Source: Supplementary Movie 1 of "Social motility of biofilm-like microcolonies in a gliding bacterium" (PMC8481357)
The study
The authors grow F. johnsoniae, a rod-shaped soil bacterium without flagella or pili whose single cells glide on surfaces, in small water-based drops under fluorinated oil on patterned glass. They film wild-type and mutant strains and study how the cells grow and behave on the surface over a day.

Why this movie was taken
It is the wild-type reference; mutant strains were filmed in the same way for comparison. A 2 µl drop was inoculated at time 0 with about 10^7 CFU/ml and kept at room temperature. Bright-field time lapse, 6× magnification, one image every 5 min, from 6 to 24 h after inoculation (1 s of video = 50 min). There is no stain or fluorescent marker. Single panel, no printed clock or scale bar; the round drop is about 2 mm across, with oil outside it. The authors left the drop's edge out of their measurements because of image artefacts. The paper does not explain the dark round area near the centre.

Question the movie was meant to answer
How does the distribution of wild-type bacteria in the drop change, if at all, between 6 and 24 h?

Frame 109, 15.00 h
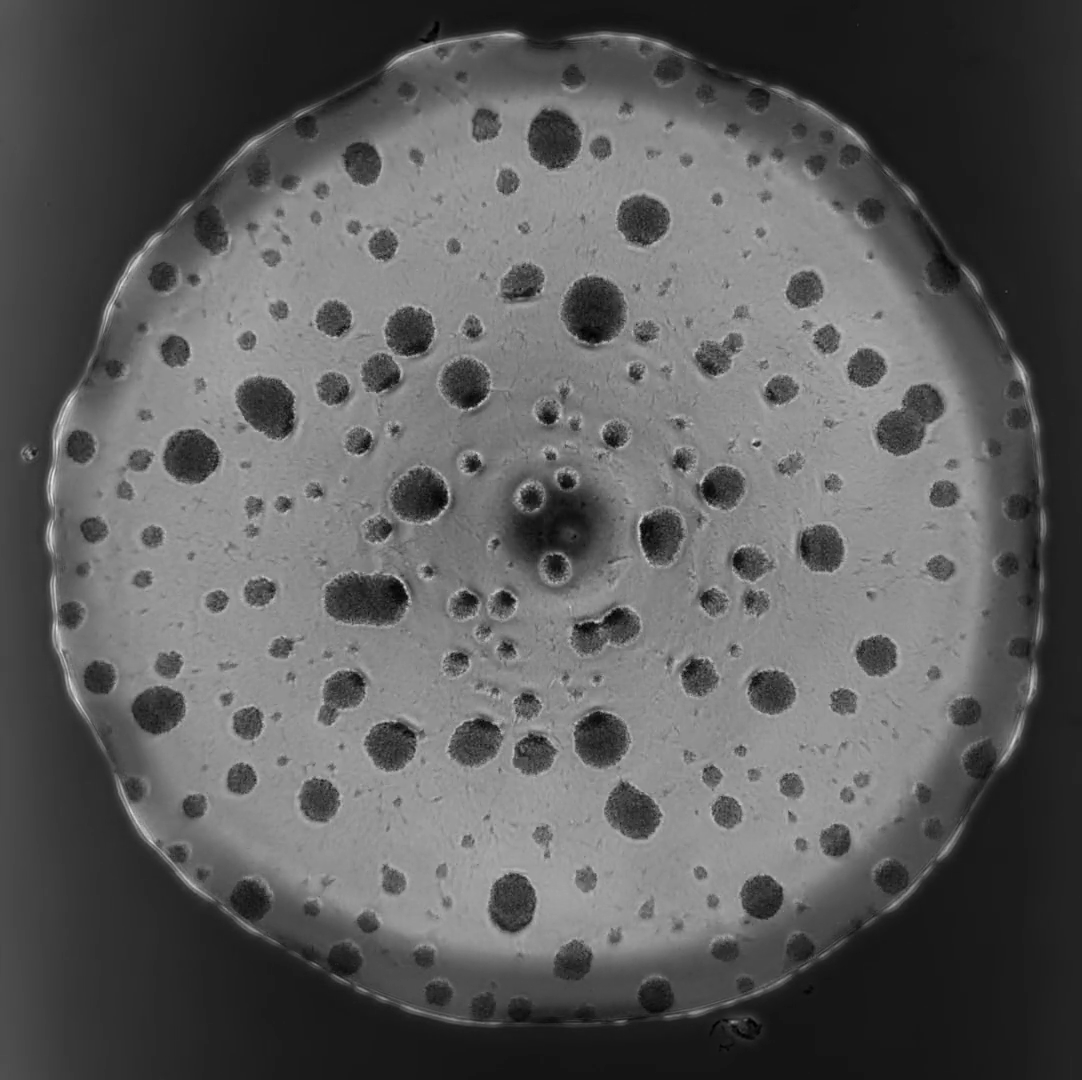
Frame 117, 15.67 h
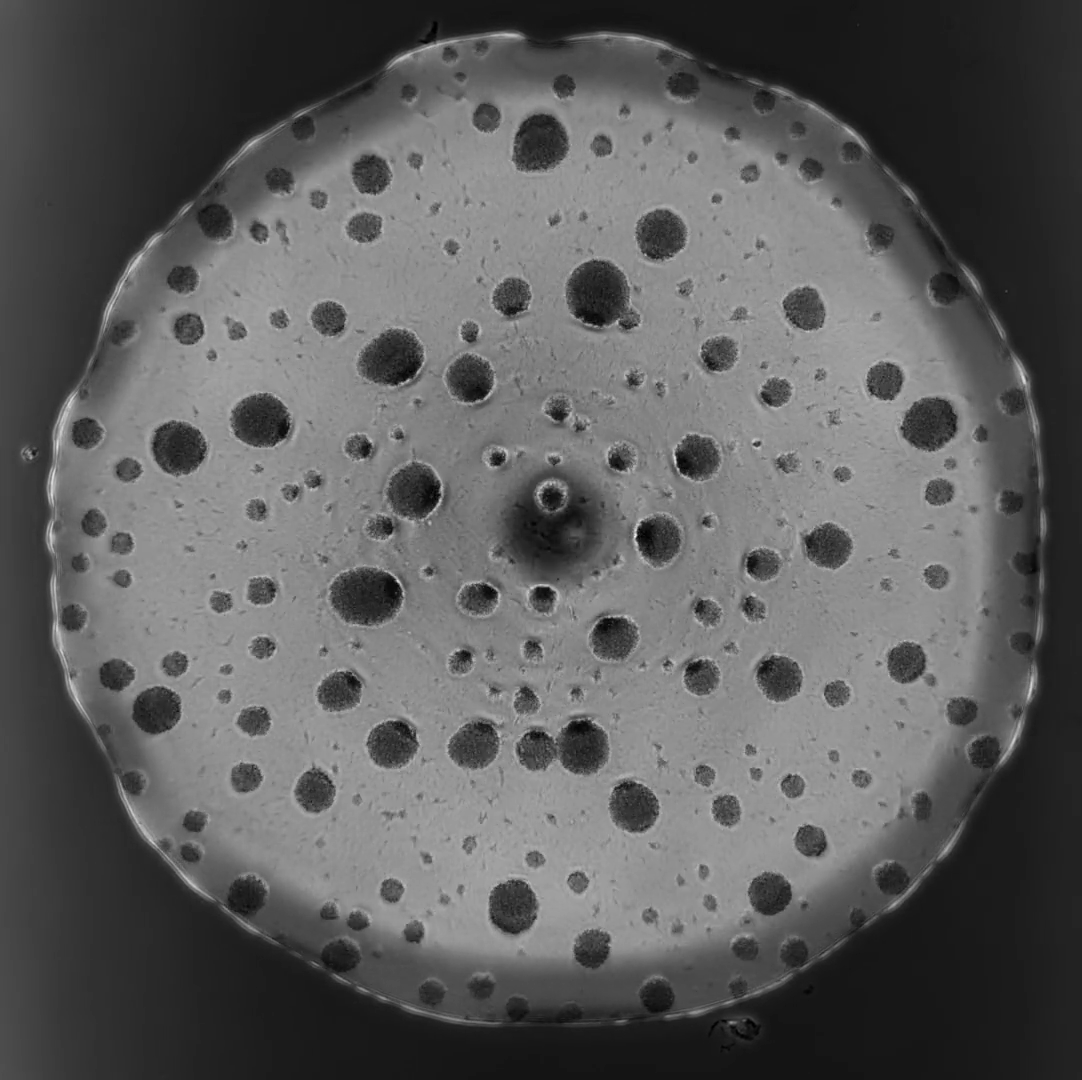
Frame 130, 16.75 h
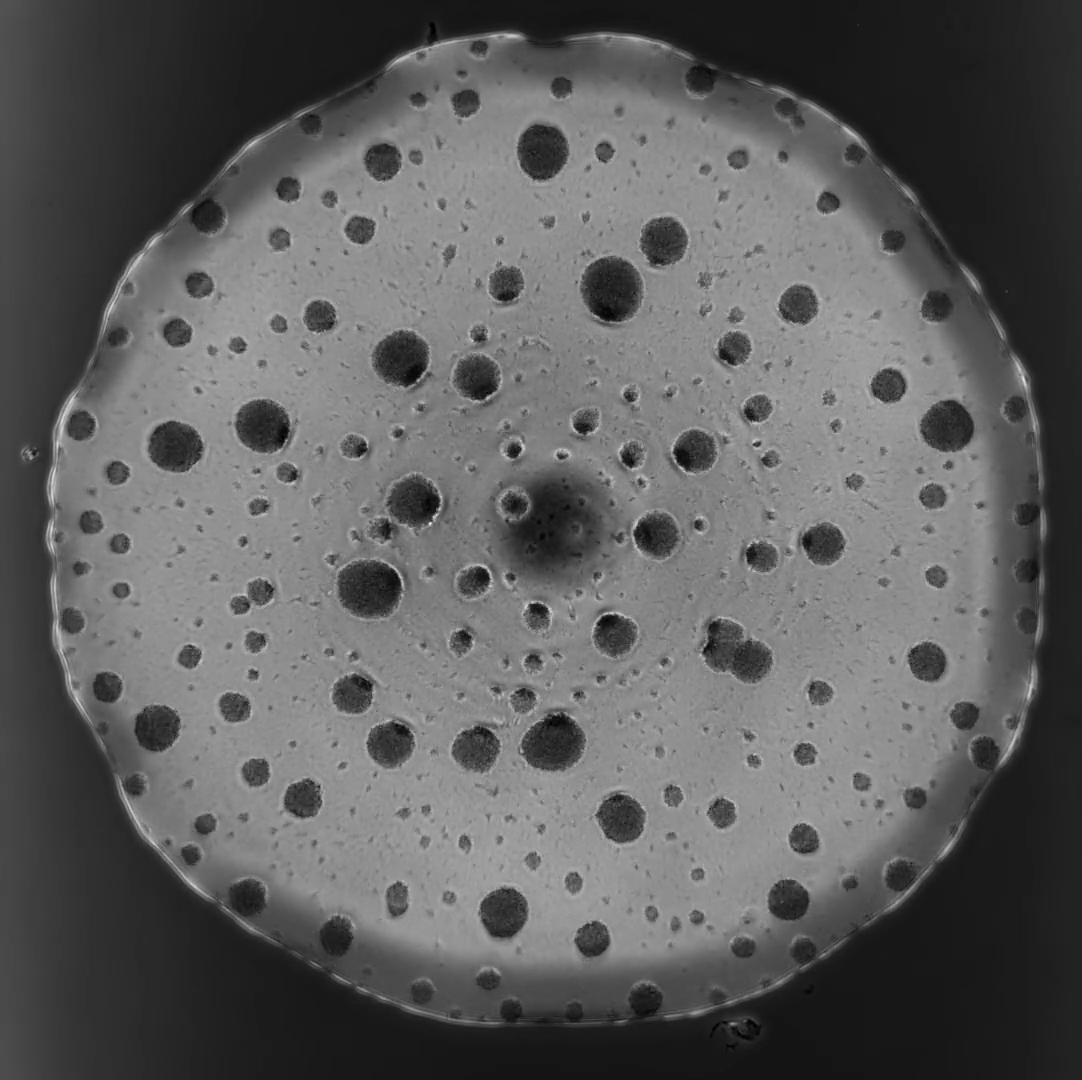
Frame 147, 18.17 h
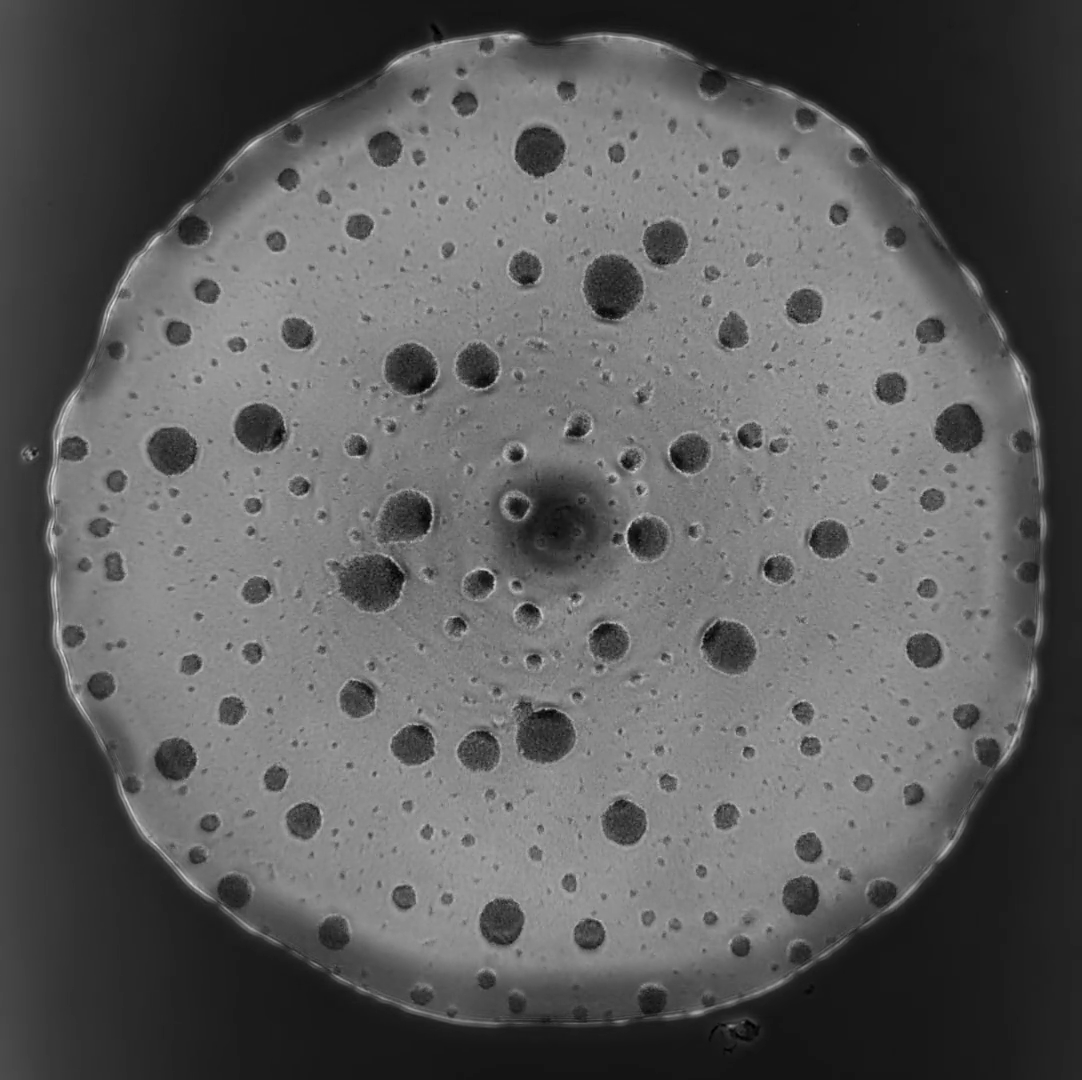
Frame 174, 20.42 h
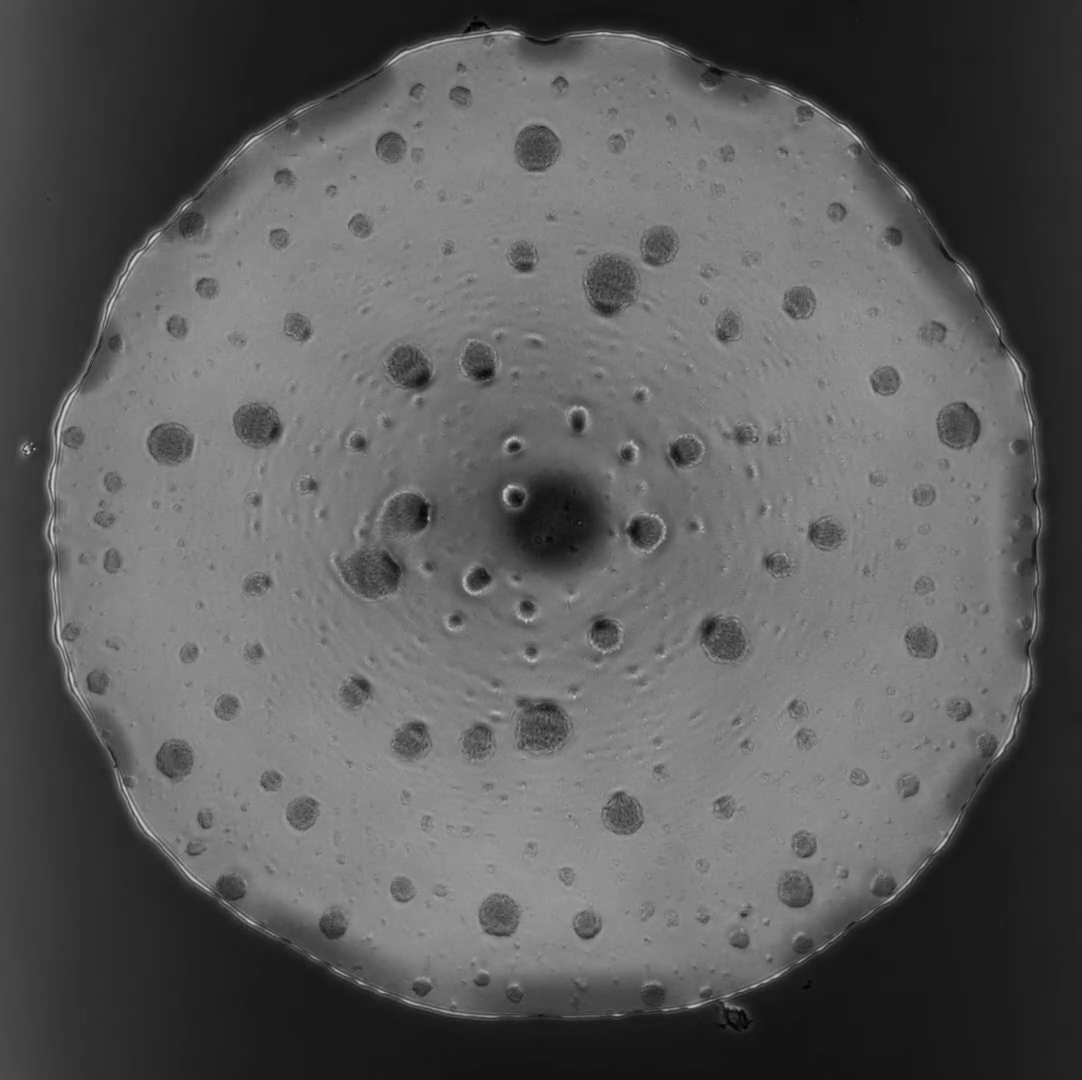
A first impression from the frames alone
Colonies seem to pass from fluid-like to arrested around 17 h, before they loosen. Up to about 16.5 h, bumps, necks and tips relax and colonies become round, in half an hour to somewhat over an hour. After about 17 h the same kind of deformation stays: the colony left of the disc keeps its tapered tip, its larger neighbour keeps its tufts, and the colony below the disc keeps a blunt shoulder for hours. The lobed mass right of and below the disc rounds only slowly. Crawling slows and large mergers stop in the same window, yet loosening starts only from about 21.5 h. Inference: the colonies have a third state, active droplet then arrested aggregate then loosened patch. It could reflect loss of motor power, matrix stiffening or stronger grip on glass. The background gives no such intermediate state.

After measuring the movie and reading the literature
Late bacterial clumps slow and keep dents
In one wild-type drop, clumps of gliding bacteria and the small material between them gradually slowed between about 17 and 19.5 hours, and two of five late contacts examined kept a bump or pointed tip, while the clumps were already shrinking and paling.

Wild-type F. johnsoniae colonies behave like active drops for much of this movie: they crawl, fuse and round up. The first reader saw that shapes made after about 17 h stay, and proposed a third, arrested state before loosening.

The proposed deciding test does not support it. Size-normalised fusion times show no trend with time (p=0.32, 29 finite events), and late events are few and badly segmented. Of five late contacts examined by eye or fit, two keep a tip or bump for hours, one rounds slowly and incompletely, and two relax. A large pair that joined at 14.9 h in the same region rounded well.

What is firmer is a gradual slowing. Median speed falls from 1.5 px per 5 min at 17 h (34 colonies) to 0.25 at 19.5 h (25), and speckle correlation at 5 min rises from 0.76 at 16.5 h to 0.95 at 19.5 h. Outline change falls from 0.052 at 13 h to 0.022 at 18.5 h. It is not a full stop: at 30 min the correlation reaches only 0.83, then falls. Nor are colonies intact until 21.5 h: apparent area drops 30% and darkness 31% between 17 and 19.5 h, although the area threshold depends on contrast. Texture between colonies also becomes more static from 17 to 19 h in three of three boxes, though it was not steadily changing before.

A drop-wide decline in gliding is the simplest account (about 60%, inferred; no movie measures energy, oxygen or single rods). The wild-type CCCP drop, with gliding chemically inhibited, has joined chains that do not round, but both CCCP drops become static only gradually. Shrinkage and dispersal, the paper's explanation, may contribute or suffice (22%). The mutant fjoh_0352 slows too, but spreads while still moving, against a required stop before spreading. No second untreated wild-type drop covers these hours.

The source paper reports that colonies stop and disperse after 15 h, plots the falling velocity and shows the CCCP freeze. Supplementary figures were checked by legend only, and the review file effectively was not read. In what I read I found no measurement of shape relaxation, interior motion or slowing between colonies. What remains is a small addition: in one drop, late slowing extends to outlines, interiors and surroundings, and some late contacts are left unrounded.

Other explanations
1. Dispersal and shrinkage cause the slowdown (the paper's reading). For: shrinking and fading run through the same hours, and the mutant spreads while still moving. Against: material between colonies also slows. About 22%.
2. Matrix stiffening inside colonies. For: some outlines persist. Against: slowing outside colonies, and material is being lost at the same time. Not tested. About 8%.
3. Stronger grip on glass only. For: fan-like ghost edges from about 19 h. Against: outline and speckle slow too, not just position. Not tested. About 5%.
4. Optical or codec effect. For: contrast falls after 18 h, and the 5-min correlation has a fixed component. Against: the fall in speed does not depend on texture, and fixed shapes can be seen. About 5%.

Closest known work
PMC8481357 (source; the only paper opened): the same movie's experiment; reports the stop, the dispersal, the falling velocity and the CCCP freeze. Left as new: a few late contacts keep their deformation, outline and speckle changes slow together, and material between colonies slows too. From search abstracts only, not opened, hence leads: PMC3691265 (gonococcal surface motility slows with oxygen depletion and loss of proton motive force; pili, single-motor level); PMC7877761 (motility within gonococcal colonies changes with attraction under antibiotics); PMC8445170 (meningococcal microcolony dispersal linked to pilus retraction); PMC7918930 and PMC8444969 (F. johnsoniae spreading colonies and biofilm; no arrest in the abstracts). The literature search was three queries and is not exhaustive.

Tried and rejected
Fusion half-times by hour: no significant trend, and late masks break or join neighbours. Raw frame difference: confounded by contrast, replaced by normalised correlation. Speckle in fjoh_0352 without CCCP: already 0.9 at 11 h, not usable. Oil corner as a null: too flat. Failed scripts: checks (time limit), 17, 18 (library attribute). Rejected: a sharp switch at 17 h; loosening that begins only at 21.5 h; an arrest confined to colonies; 'everything stops', which the 30-min correlations do not support. Not run: order of stop and spread per colony, single-rod tracking, oxygen or medium rescue.

